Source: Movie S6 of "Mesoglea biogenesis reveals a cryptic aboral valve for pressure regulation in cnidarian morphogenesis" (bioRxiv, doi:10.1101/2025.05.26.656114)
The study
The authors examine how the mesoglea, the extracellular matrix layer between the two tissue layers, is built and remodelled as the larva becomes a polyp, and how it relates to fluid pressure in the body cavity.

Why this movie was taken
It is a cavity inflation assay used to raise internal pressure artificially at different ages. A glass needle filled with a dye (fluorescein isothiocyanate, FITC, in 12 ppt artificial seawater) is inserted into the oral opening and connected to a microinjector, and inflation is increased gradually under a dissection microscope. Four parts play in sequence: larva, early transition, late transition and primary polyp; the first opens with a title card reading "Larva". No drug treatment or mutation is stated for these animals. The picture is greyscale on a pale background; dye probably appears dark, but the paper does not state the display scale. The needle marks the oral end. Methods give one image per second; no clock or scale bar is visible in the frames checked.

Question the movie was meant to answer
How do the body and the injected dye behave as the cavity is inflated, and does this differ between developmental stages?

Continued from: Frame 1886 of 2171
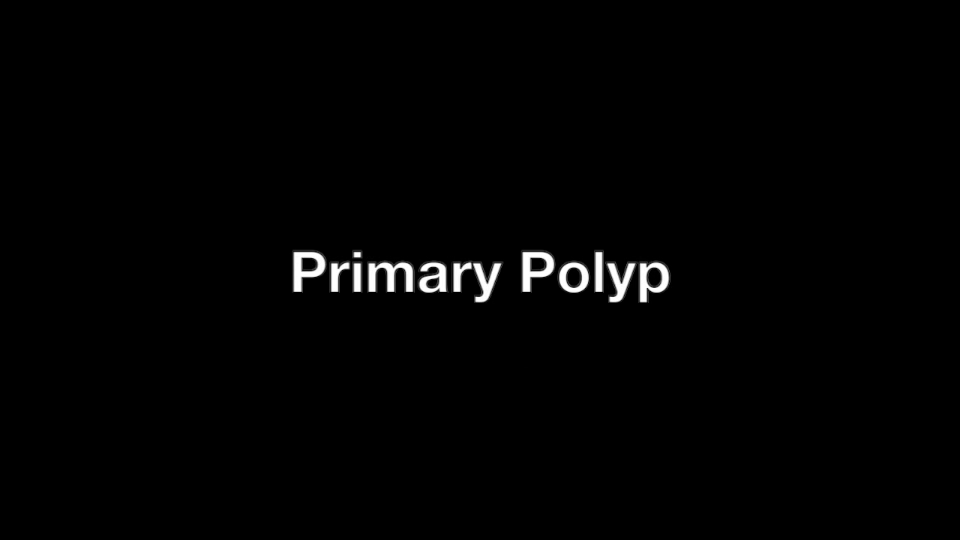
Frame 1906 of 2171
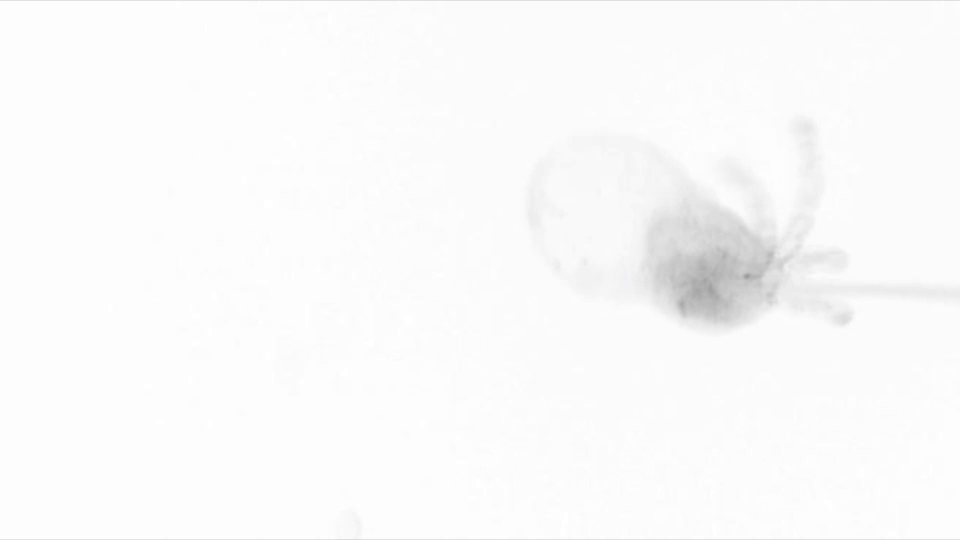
The primary polyp begins with its gastric cavity already partly distended and functionally divided. Its aboral end is a clear, thin-walled bulb, while the narrower oral half, crowned by at least four slender tentacles around the needle, is dense and streaked. The bulb is probably the physa, the thin-walled aboral region of the polyp, already filled with clear water that holds it open as a hydrostatic chamber.

The oral density ends at a fairly abrupt border. Dye entering through the pharynx and held between the mesenteries, with little mixing into the bulb, would explain this. A contracted column, thickened by muscle and folded tissue, could add to the density or produce the border itself. Spread of the density into the bulb on further injection would favour dye.

The tentacles remain pale, so there is no clear sign that dye has entered them yet. No plume leaves the mouth or aboral end, but this starting state does not yet test the wall or the weak-point idea.

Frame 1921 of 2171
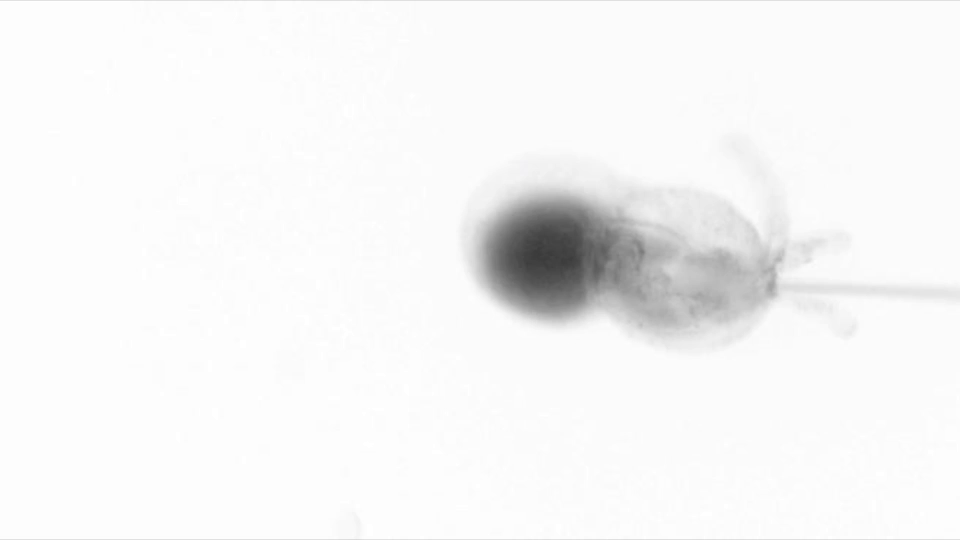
The primary polyp sends the injected dye deep into its aboral bulb, while the column nearer the mouth does most of the stretching. A rounded dye pool appears suddenly in the bulb, then enlarges and darkens, leaving a clear margin on one side. Dye was therefore delivered past the oral half, either through the pharynx or from a deeply placed needle, and has not yet mixed with the clear water.

The body lengthens by roughly a quarter and the oral column widens by a similar fraction, while the bulb's breadth barely changes. Pressure acts throughout a connected cavity, so this probably reflects displaced water unfolding a contracted column. A waist persists between the two regions.

The column clears as it swells, revealing internal strands, probably pharynx and mesenteries. This corrects my earlier preference: its initial density was mainly contracted, folded tissue rather than dye. The tentacles remain pale and no plume leaves the mouth or aboral wall, so fluid is contained at this filling.

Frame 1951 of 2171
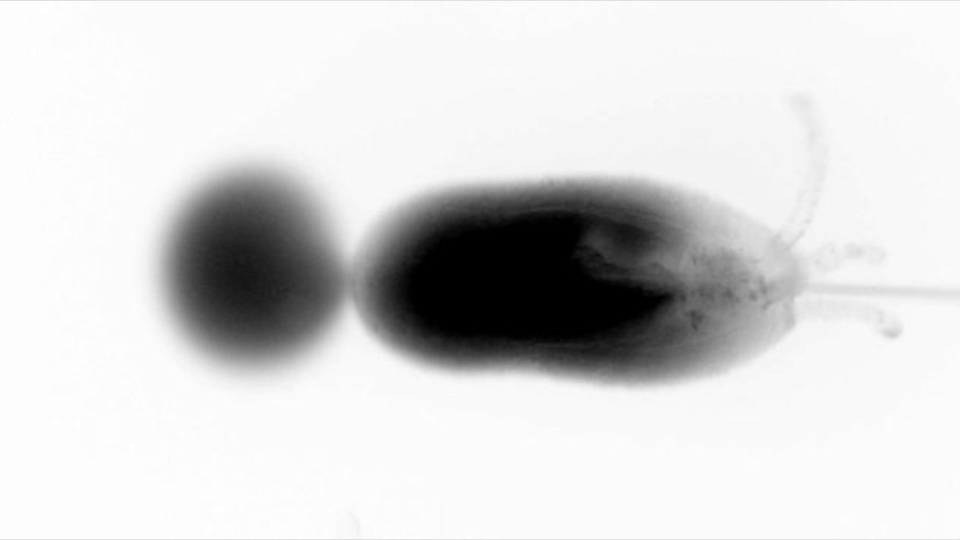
The primary polyp stretches into a smooth tube, then vents dye through its aboral pole. Dye spreads orally from the bulb into the column, and by midway the waist has largely opened, leaving a shallow notch in one flank. This suggests that it was contracted or folded wall, not a fixed partition. The body lengthens by about 40% and widens by roughly 25–30%, with growth slowing toward the end. Unlike the late-transition animal, length outpaces girth, as expected if circular muscle or mesoglea restrains the column, though unfolding may contribute.

A large, round dye cloud then appears abruptly, joined to the pole by a narrow neck, while the mouth remains clear. The body narrows only slightly, so most fluid stays inside; mixing with seawater and continued supply probably swell the cloud. A second aboral leak, now at the pole itself, points to a pressure-opened pore. Companion movies of the same study support this: they render a muscular aboral pore in open and closed states, show another inflated polyp venting at the same pole, and show an uninjected control polyp contracting as particles appear outside its aboral end. A small rupture here is less likely but not excluded. The tentacles stay pale, and pale strands within the column still mark the pharynx and mesenteries.

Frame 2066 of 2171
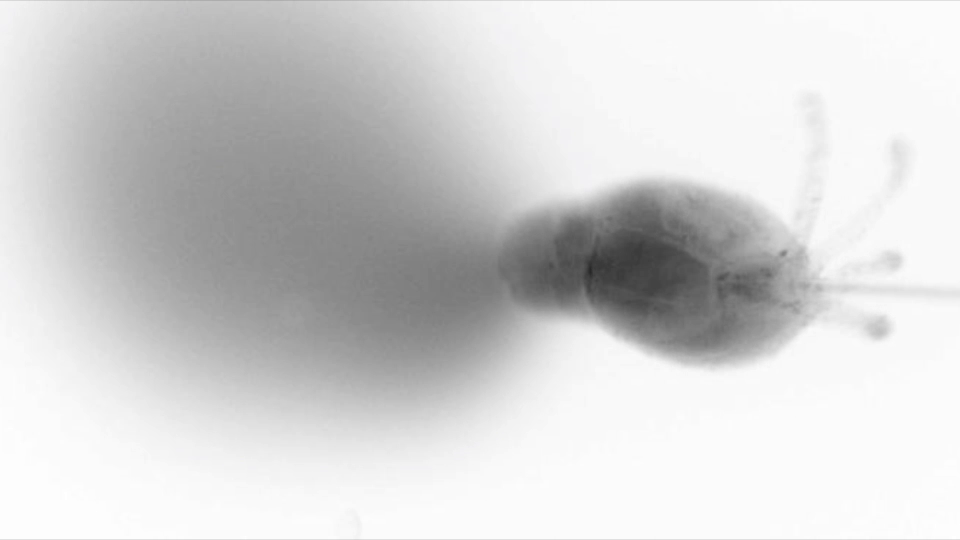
The primary polyp empties through its aboral pole and shrinks without falling into a slack sac. The body shortens by about 30%, fastest in the first half; the aboral region narrows by roughly 40% but the oral column by only about 10%, so more than half the volume is probably lost. My earlier remark that most fluid stays inside held only briefly.

The waist reopened by inflation returns, then sharpens into a transverse crease. Such uneven narrowing suggests circular muscle squeezing the aboral fluid out while longitudinal muscle, much of it in the mesenteries, shortens the column. Elastic recoil of the mesoglea probably helps, and folding of a deflating wall could also produce the crease.

Dye leaves preferentially and the cavity clears, exposing the mesenteries. The plume stays joined to the pole and the mouth stays clear, so no resealing is evident yet. A pore or a small rupture both remain possible. The tentacles stay extended and mostly pale, suggesting that little dye entered them.

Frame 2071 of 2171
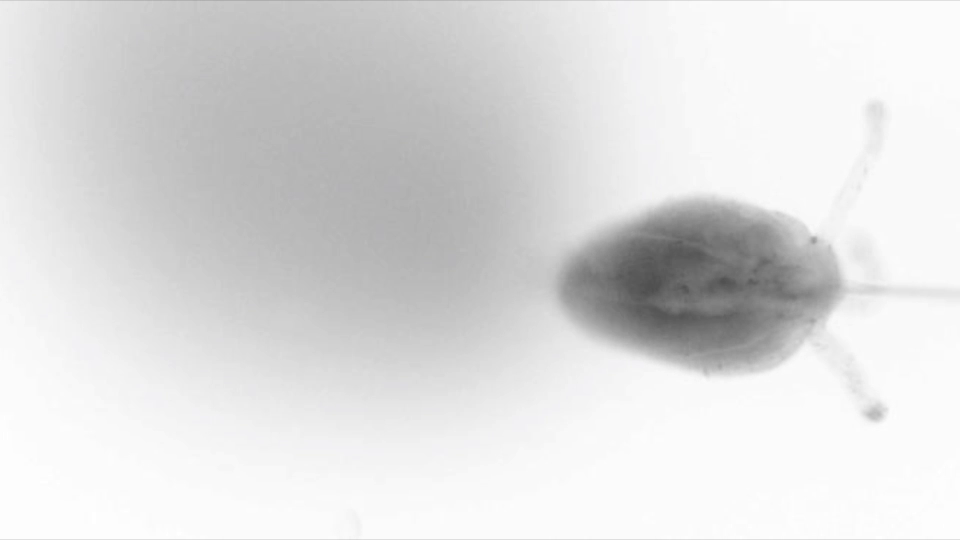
The primary polyp has gathered itself into a smooth, compact cone, and its aboral outlet has nearly or fully stopped leaking. The body is about 10% shorter at almost unchanged maximum width. The crease is gone, and the narrow aboral bulb now merges into the column, so the crease was a reversible fold or muscle constriction rather than a fixed boundary. Longitudinal muscle in the mesenteries probably drew the aboral end in, helped by elastic recoil of the mesoglea.

The dense neck of dye at the pole has disappeared, leaving a paler, dispersed cloud. Contraction closing a pore would explain this, but so would falling pressure across a small wound. The body stays dense and streaked, from packed mesenteries and probably some retained dye.

The polyp barely moves at first, then body, tentacles and cloud all change within a few frames, too abruptly for simple dispersal; footage was probably omitted, so the speed of contraction and sealing cannot be judged.

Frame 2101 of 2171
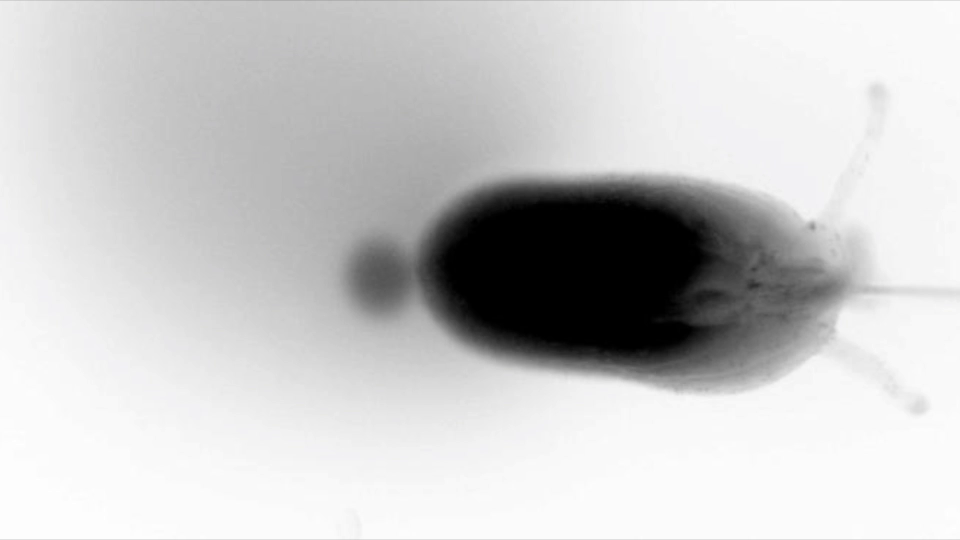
The primary polyp refills, holds the new fluid at first, then vents again at its aboral pole. Dye appears in the aboral half and darkens into a saturated core, rounding the cone into a broad tube. The body lengthens by about 50% and widens by roughly 15–20%, perhaps doubling its volume. Most of this growth precedes any fresh leak, so the outlet had effectively closed, which my last note left uncertain.

A tiny wisp then emerges at the pole and swells into a discrete round puff, while the mouth shows no clear jet; the pale smudge beside it was there before refilling and is probably an out-of-focus tentacle. Closing and reopening at the same place fits a pressure-sensitive aboral pore held shut by surrounding muscle and opened as the wall stretches, as the muscular valve rendered in a companion movie of the same study suggests. A small wound pinched closed by contraction could reopen similarly, but is now the weaker explanation.

Stretch is now concentrated aborally, unlike the first filling, while the oral column changes little and its pharynx and mesenteries stay visible. Muscle tone there may restrain it. The tentacles remain pale.

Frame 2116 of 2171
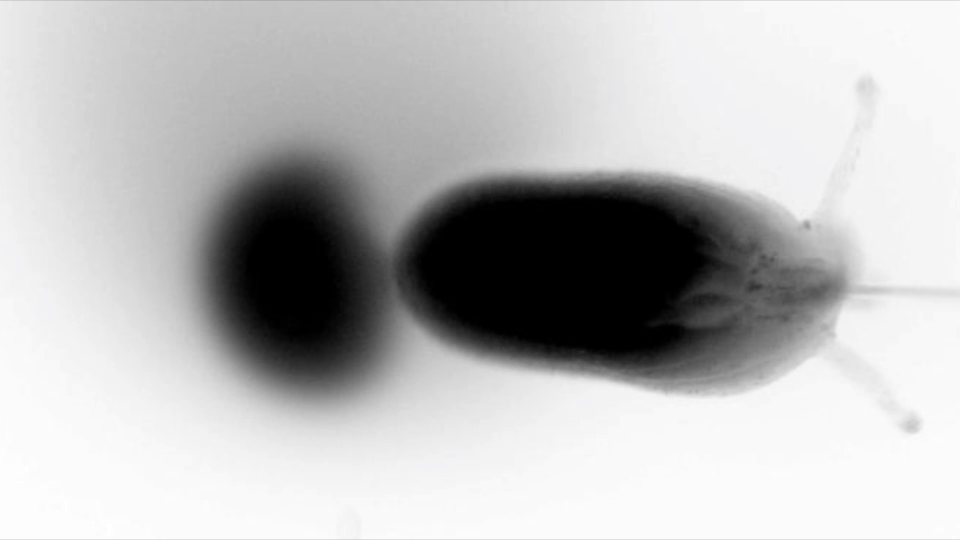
The primary polyp vents through its aboral pole while its wall approaches a new balance between supply and loss. The puff at the pole grows rapidly into a dense cloud, broader than long and still joined to the pole by a paler neck. Even so, the body lengthens by about 5–6%, mostly early on, while its width stays within about 2%. Supply therefore still slightly exceeds loss, and the outlet probably limits further pressure rise like an overflow, as the mouth did in the larva.

Late stretch now adds length but hardly any girth, consistent with circular muscle tone or mesoglea restraining width. The gain is small and concentrated at the aboral end.

The first venting emptied the polyp, but this one has not, so an open outlet alone does not force collapse; contraction or reduced supply probably drove that earlier shrinkage. The smooth, intact pole and narrow exit do not suggest a spreading tear, but cannot separate a pore from a small wound.

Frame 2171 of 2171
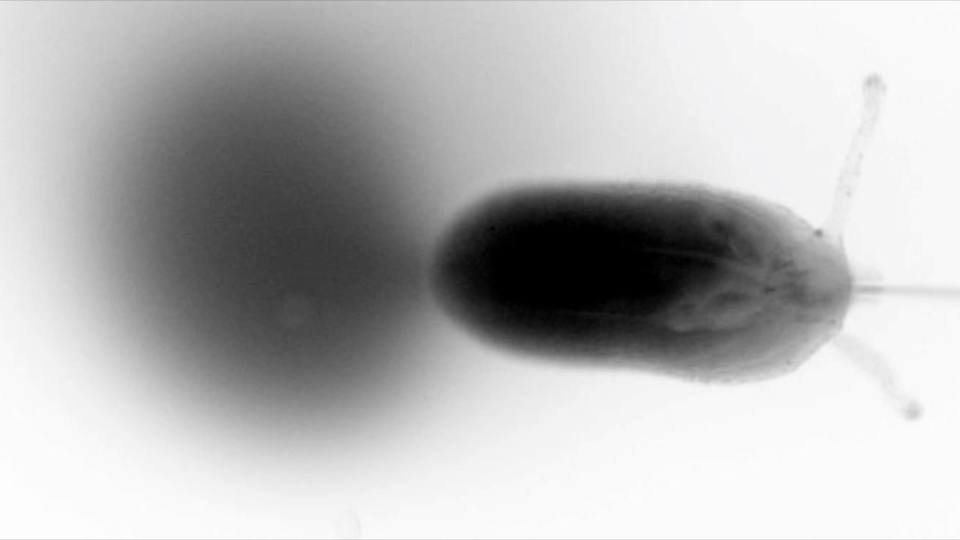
The primary polyp tips from near balance into slow deflation through its aboral pole. The dye cloud first grows while the body holds its size. The body then shortens by about 6–7% and narrows by about as much aborally and 10% in the column, perhaps losing a fifth to a quarter of its volume. Supply has probably dropped or stopped, leaving wall tension to push fluid out. No crease or waist forms, unlike the first emptying, so gentle elastic recoil of the mesoglea with some muscle tone fits better than a strong local contraction.

The cavity's dye pales, exposing the mesenteries, while the external cloud spreads and fades, still joined to the pole by a faint link. The outlet has therefore not clearly closed, and the movie ends before full recoil.

Across the four animals, the larva and early-transition animal leaked at the mouth, and the two older ones aborally. This suggests that the pressure outlet shifts with development, probably as the aboral pore and its muscle mature. A companion movie fits: a sibling polyp vented aborally on inflation, whereas an FGFRb mutant showed no aboral plume, ballooned and eventually leaked at the mouth. One animal per stage, unknown pressure and different fillings still prevent a firm conclusion.

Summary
In *Nematostella*, two epithelia joined by mesoglea enclose a fluid-filled gastric cavity whose pressure is set by supply, wall tension and leakage. Times are frame numbers, because playback is not continuous throughout: footage jumps just before 2073.

The larva (about 91–645) lengthened by roughly a third and gained perhaps two-thirds in volume at its peak, while leaking at the mouth in repeated puffs; it then narrowed, largely stopped leaking, refilled and leaked again. The early-transition animal (671–1266) roughly tripled its estimated volume by 931 and gained about another 30%, then reached a plateau as dye kept escaping at the mouth. The late-transition animal (1301–1869) widened slightly more than it lengthened, paused in growth (about 1637–1685), then lost dye beside its aboral tip; it stayed inflated. The primary polyp (1906–2171) stretched into a tube, vented at its aboral pole by 1951, shrank by 2066, nearly or fully stopped leaking across the footage jump, refilled by 2101, vented again and slowly deflated.

Wall compliance, muscle tone and outlet closure probably act together. Pressure was not shown, so their contributions cannot be separated.

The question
Partly answered. All four bodies expand as dye enters, and none is seen to burst. The clearest difference is where dye escapes: at the mouth in the larva (from about 181, and again by 641) and early-transition animal (from about 829), beside the aboral tip in the late-transition animal (from about 1690), and at the aboral pole in the polyp (1951, 2101–2171). Companion movies of the same study support a real aboral outlet in older animals: they render a muscular aboral pore in open and closed states, a second inflated polyp vents there, an uninjected control polyp contracts as particles appear outside its aboral end, and an FGFRb mutant leaks late at the mouth with no aboral plume. Shape also differs: the late-transition animal gains more girth, while the polyp's expansion is mainly lengthening. The movie cannot establish a stage trend in stiffness or leak threshold, because it shows one animal per stage, unknown pressure, no scale and different starting contraction. Elastic recoil was not tested separately from muscle.

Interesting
1. The polyp's aboral outlet leaked, nearly or fully stopped, and reopened at the same place (1951–2116). It is probably a muscular pore acting as a pressure valve; a pinched wound is less likely. From other work, mesoglea at the aboral end is thickened into a knot of densely packed fibrils (PMC12549020), so the outlet may be built into specialised matrix. High confidence in reversibility, moderate to high in a pore. Test with repeated inflations under measured pressure while imaging the pore muscle and mesoglea.

2. Waists, notches and a crease formed and disappeared (larva 611; early transition 1266; polyp 1951–2073). Local muscle contraction may redistribute fluid, although passive buckling could contribute. Moderate confidence. Compare relaxed and untreated animals at matched pressure while imaging muscle.

3. The polyp's tentacles stayed pale while its column filled (1921–2171). Their bases may restrict flow, or existing water may delay dye entry; thin tentacles also hold little dye. Low confidence. Image dye at high magnification during slow, sustained inflation, with and without muscle relaxant.

